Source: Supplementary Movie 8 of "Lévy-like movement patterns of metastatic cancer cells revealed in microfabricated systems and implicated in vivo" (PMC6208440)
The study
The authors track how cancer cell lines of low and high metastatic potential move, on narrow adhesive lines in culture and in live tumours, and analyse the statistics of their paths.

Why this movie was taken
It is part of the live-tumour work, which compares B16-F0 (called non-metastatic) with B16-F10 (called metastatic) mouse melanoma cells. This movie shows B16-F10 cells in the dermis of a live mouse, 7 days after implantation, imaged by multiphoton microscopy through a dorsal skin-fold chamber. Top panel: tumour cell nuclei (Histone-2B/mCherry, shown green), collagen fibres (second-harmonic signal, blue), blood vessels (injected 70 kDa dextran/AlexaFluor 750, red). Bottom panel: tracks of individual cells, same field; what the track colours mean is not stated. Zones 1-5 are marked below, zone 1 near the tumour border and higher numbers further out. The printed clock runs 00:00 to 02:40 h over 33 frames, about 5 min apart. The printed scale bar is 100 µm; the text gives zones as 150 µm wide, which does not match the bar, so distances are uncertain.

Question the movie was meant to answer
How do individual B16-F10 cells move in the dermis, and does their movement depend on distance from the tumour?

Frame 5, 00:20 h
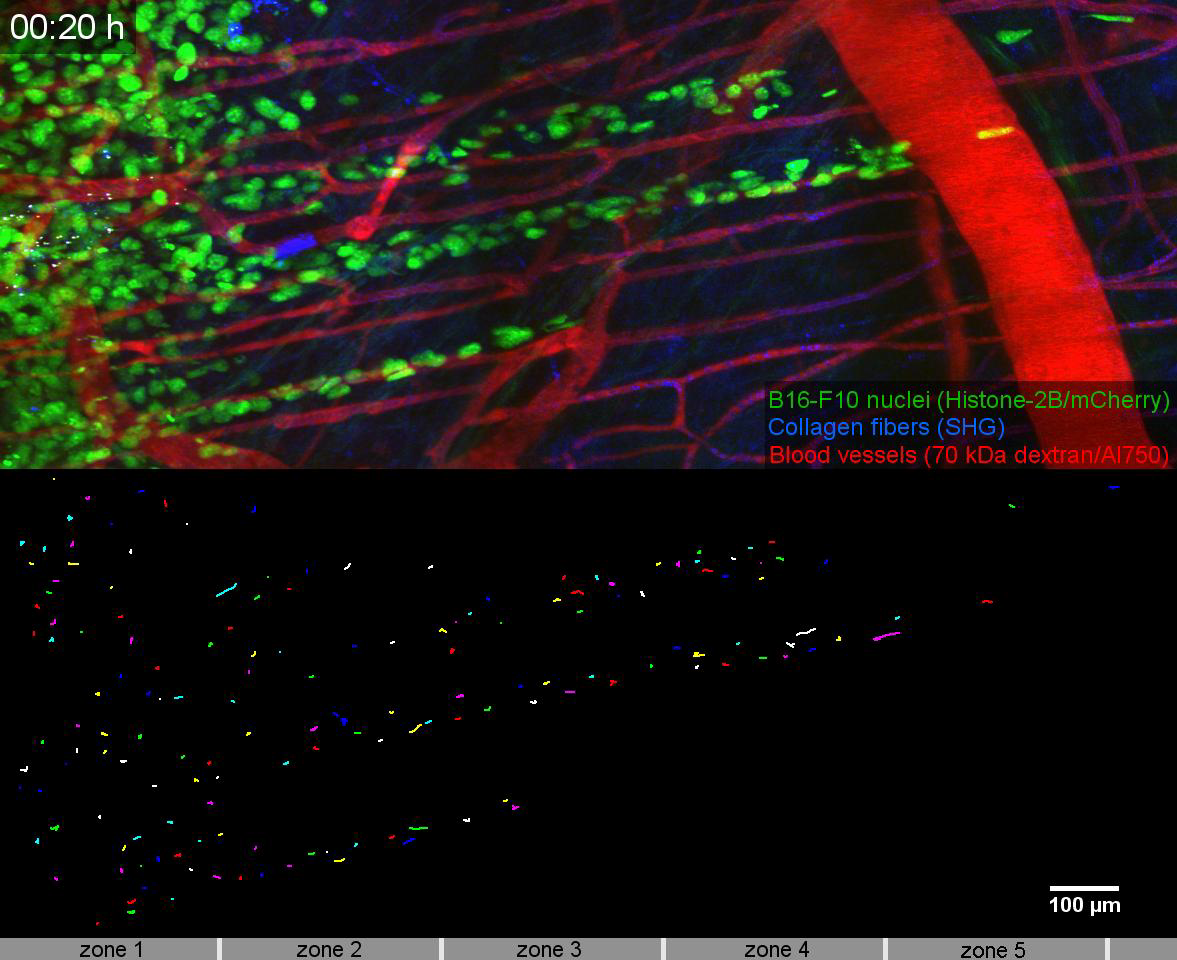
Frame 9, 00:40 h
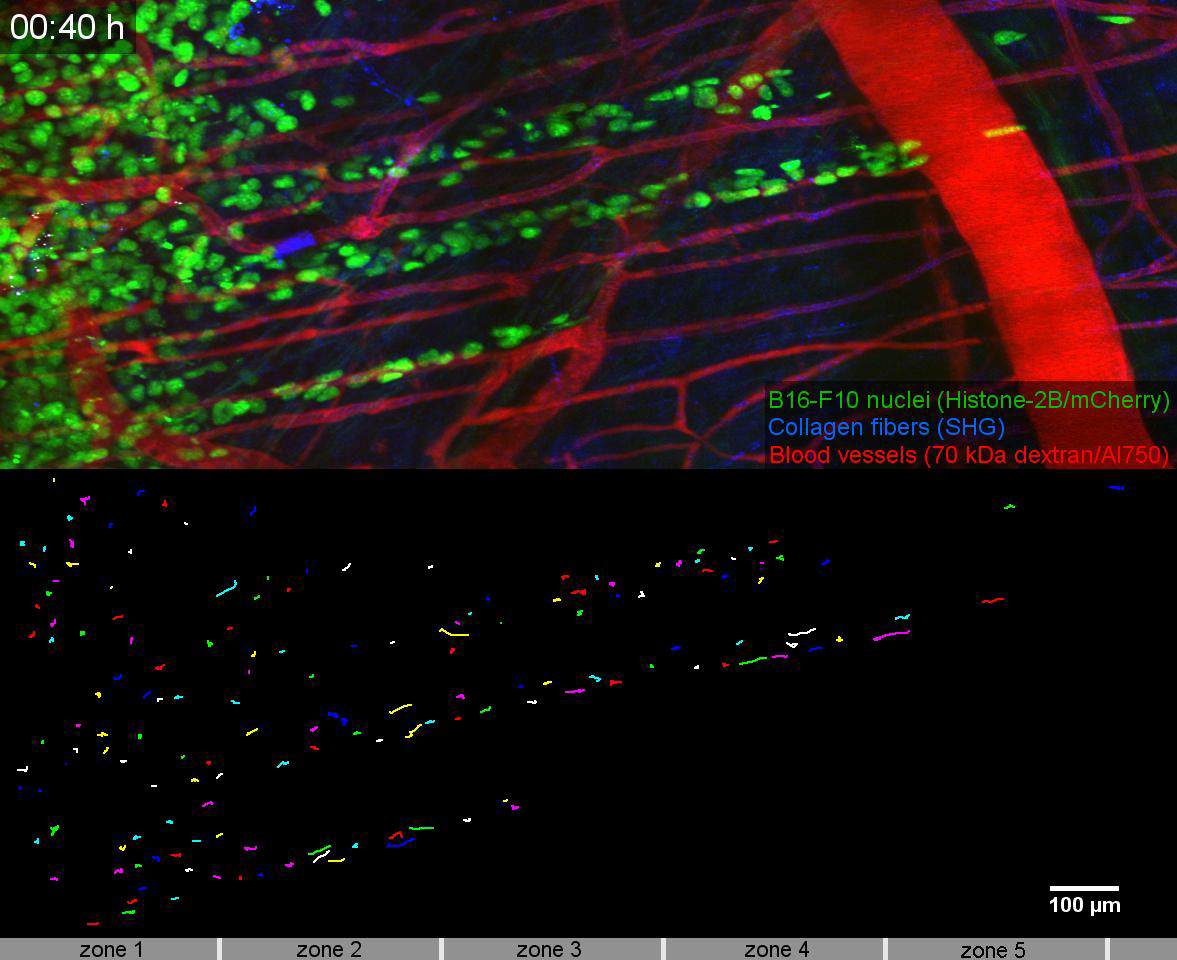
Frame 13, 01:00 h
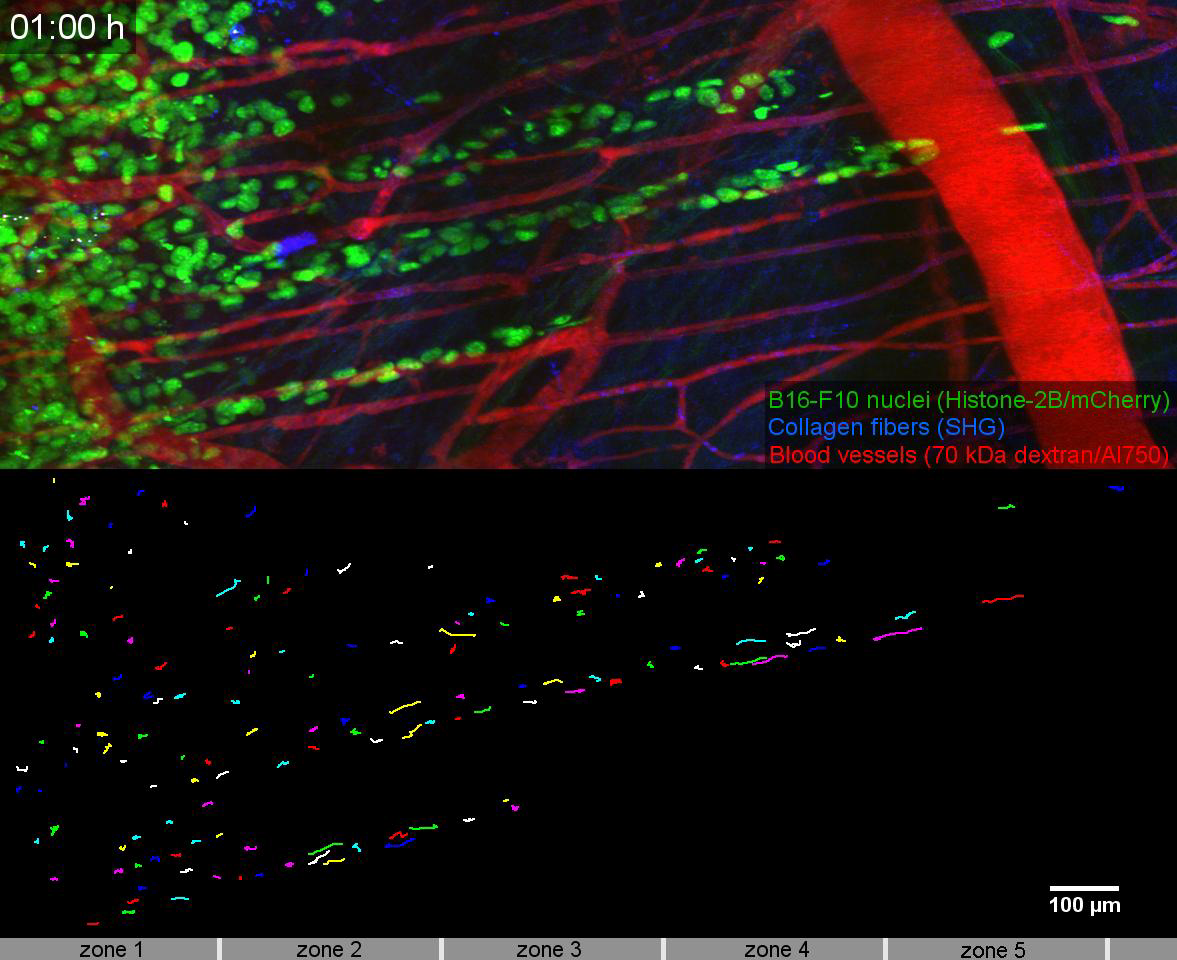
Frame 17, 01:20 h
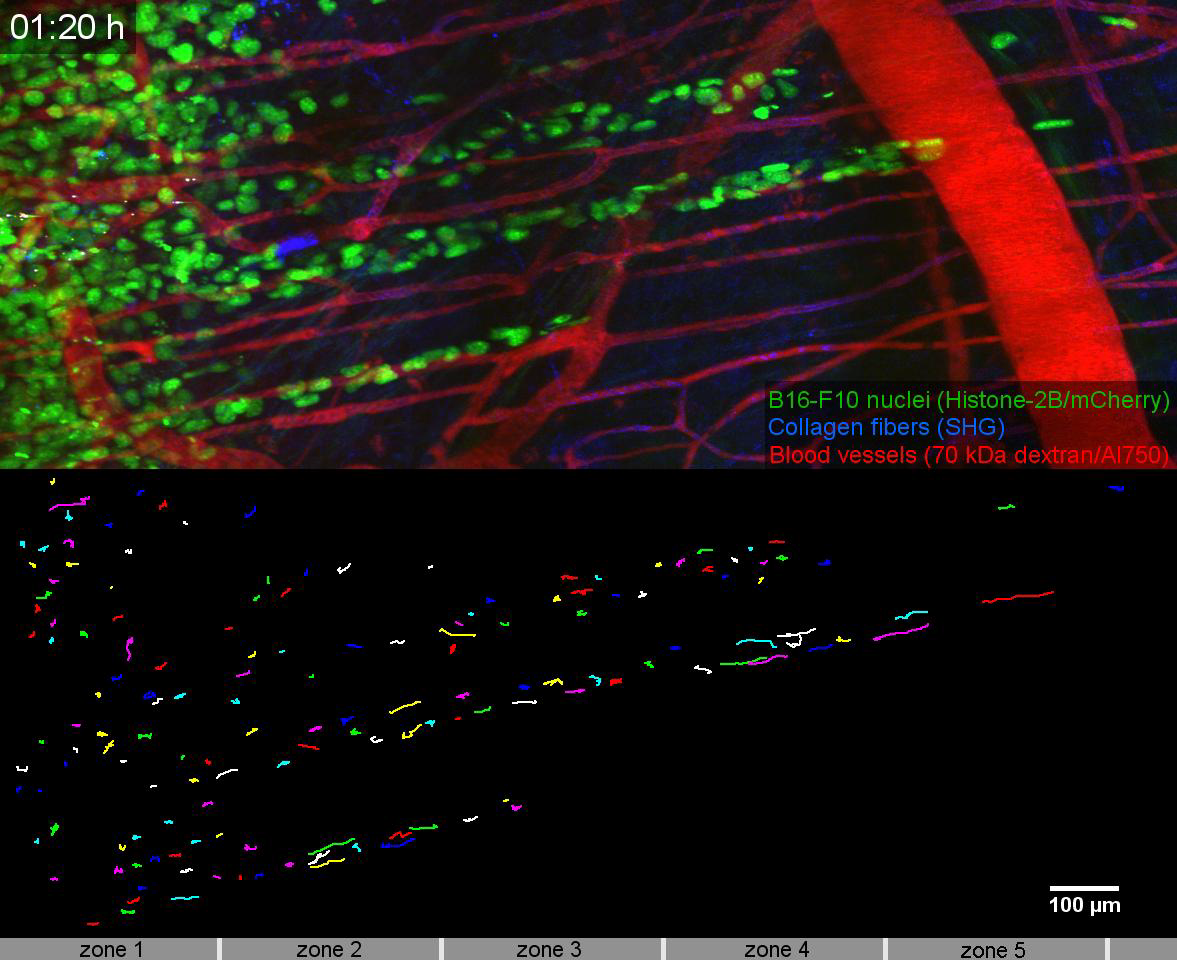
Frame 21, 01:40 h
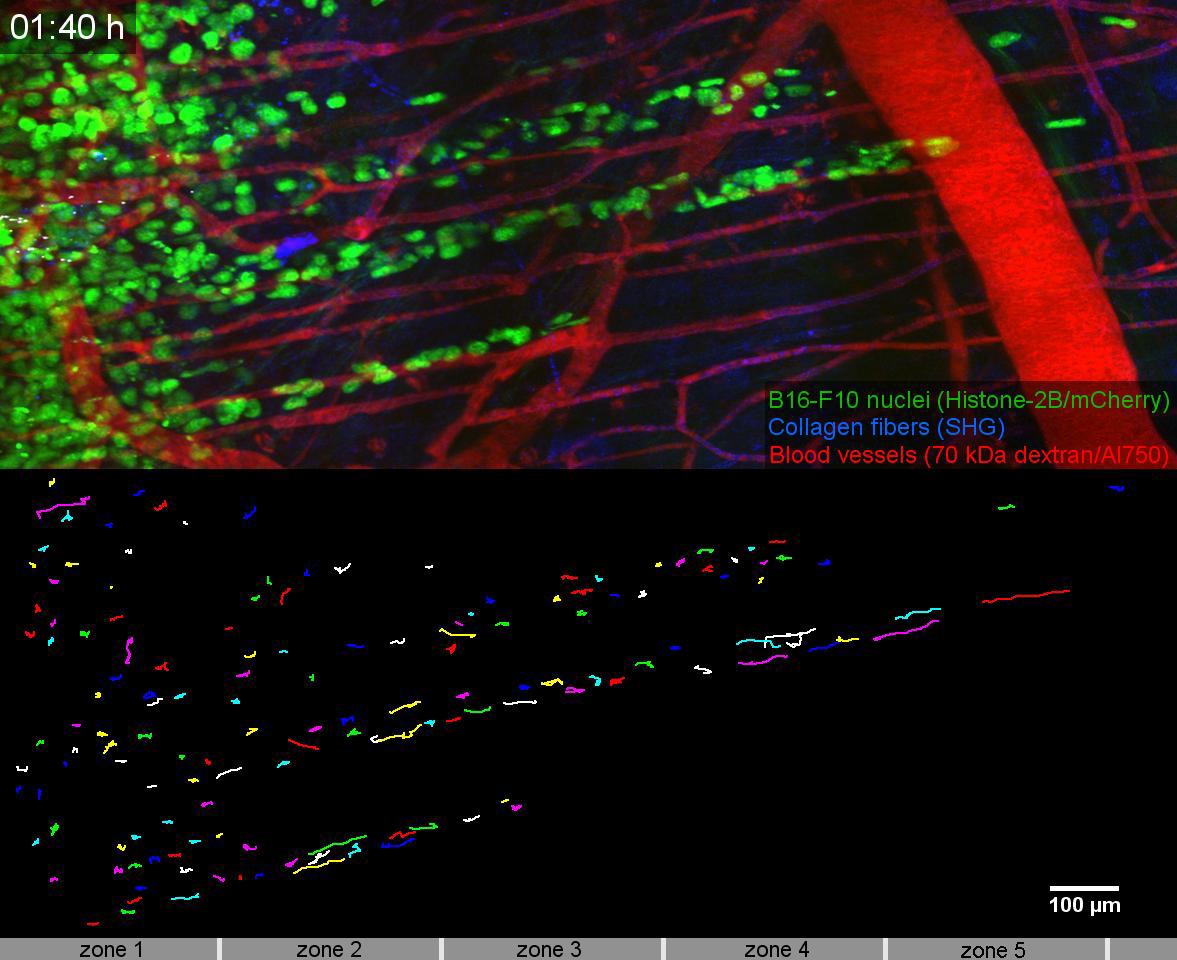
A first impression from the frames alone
Close neighbours in the same file move in opposite directions. Seen: tracks a nucleus or two apart lengthen outward and tumourward at the same time while the vessels stay put, and this recurs to 02:40. Inference: the route fixes an axis but not a polarity, so outward spread could come from one-dimensional diffusion out of a crowded source rather than from outward chemotaxis.

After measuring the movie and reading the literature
Melanoma cells pass each other in one file
In one live mouse tumour, melanoma cells queued along the same vessel-lined route sometimes travel in opposite directions and slip past one another, but close neighbours oppose each other no more often than chance, and why they do so was not tested.

Tests that could not be run come first: no gradient, polarity reporter, depth data or second B16-F10 mouse is available, and reversals after contact were not scored. The cause is therefore untested.

Melanoma cells leaving this tumour follow narrow routes beside dermal vessels. What is seen: in the lower file one nucleus travels 48 µm outward while a neighbour travels 48 µm towards the tumour; they pass about 10 µm apart at 35-40 minutes and end 74 µm apart. The nuclei show it, and nuclear kymographs contain ridges of opposite slope. A second place, zone 4 of the middle file, was confirmed by eye. Patch matching agreed in sign with the tracks in 87% of 211 moving windows, though it recovers only part of some paths. Vessels move little beside this: under 1 px in zones 3-5, 2-3 µm in zone 2, more in zone 1.

Opposition is not a special relation between neighbours. Of 86 moving pair-windows within 20 µm, 41% were opposed; shuffling cells gave 40%. Patch matching found slightly fewer opposed pairs than chance at 20-40 µm (26% of 81) and a positive correlation of 0.29, so weak co-movement may exist and full independence is not shown.

Net displacement is indistinguishable from zero in zone 2 (14 out/18 in of 37), zone 3 (13/8 of 26) and the lower file (7/7 of 16). There the route supplies an axis with no detectable polarity, although drift below about 4-6 µm in 160 minutes would be missed. Elsewhere evidence is mixed. Zone 4 counts lean outward (13/3 of 22, p=0.021), but the mean does not (p=0.16), and a discarded drift correction reversed it. The upper file leans slightly outward (p=0.046), and zone 1 does so only after a fragile drift correction (27/9 of 66). The tests are uncorrected. Weak chemotaxis is thus not excluded. "One-dimensional diffusion" is also too simple: the authors report superdiffusive exponents of 1.47-1.87 in zones 2-4.

The paper builds reversals into persistence time and displays these tracks, but Figs 3 and 4 and the text and supplement passages read contain no direction count or neighbour correlation. The behaviour is known elsewhere: glioblastoma followers move both ways, uncorrelated with mostly outward leaders, also along vessels (PMC6375955), and glioma oncostreams hold oppositely moving cells (PMC9232499). What remains new is a melanoma example in one dermal field, with opposition at chance frequency. B16-F0 evidence is weak: about 10 of 31 pair-windows.

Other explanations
1. Weak outward chemotaxis hidden by noise: about 20%. For: zone-4 and upper-file counts. Against: no net drift in zones 2-3 or lower file, but drift of roughly 4-6 µm in 160 min would be missed. Not excluded.
2. Crowding pressure, the paper's account of zone 2: about 10%. For: zone 1 leans outward after drift correction (27/9). Against: zone 2 is 14/18.
3. Repulsion between neighbours: about 5%. Against: no excess opposition at short range, and patch matching leans the other way. Reversal after contact was not scored.
4. Linking errors: under 5% for the main pair; some crowded zone-4 tracks are doubtful.
5. Tissue drift: rejected for the opposed pair, since a shared 2-3 µm shift cannot give +48 and -48 µm side by side. Zone-1 direction does depend on it.
6. Separate adjacent lanes or depths: likely partly true (about 10 µm lateral gap), compatible with the reading; depth untestable here.

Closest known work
Nearest, opened: PMC6375955, intravital glioblastoma, H2B-Dendra2 nuclei. SAME: leader cells mostly move away from tumour (74%), followers move both ways; leader and follower directions uncorrelated, including along vessels and white-matter tracts; invading and regressing cells nearly balanced (invading 54-62% at the diffuse and invasive margins). DIFFERS: brain, patient-derived glioma cells; no measured pair passing in one dermal file.

PMC9232499 (opened in passages), glioma oncostreams in vivo. SAME: aligned cells moving in equal but opposite directions. DIFFERS: fascicles within glioma.

PMC7244185 (abstract only): model of streams of cells moving in opposite directions.

PMC6208440 (source, opened): reversing walks, no direction analysis found.

LEFT AS NEW: the melanoma/dermis example, and the count showing opposition at chance frequency among close neighbours in one field.

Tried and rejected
Four track reconstructions fragmented or mislinked before the one used; even it yields 66 zone-1 and 37 zone-2 tracks against the paper's 30 and 30 cells, so some cells may be split (zones 3-4: 26 and 22 against 29 and 23). Masked phase correlation for drift gave an impossible 20 px in zone 4 and reversed that zone to 5-6 out/14-15 in; it contradicts 0.4 px from unmasked correlation and was discarded, but it shows that the zone-4 lean depends on drift correction. Short-range opposition between neighbours: tested, not supported. B16-F0 zone-2 outward drift (31/4 of 60) rests on uncertain drift (raw mean -1.5 µm) and is not claimed. A check was a syntax error. Literature searches covered openly licensed papers only.

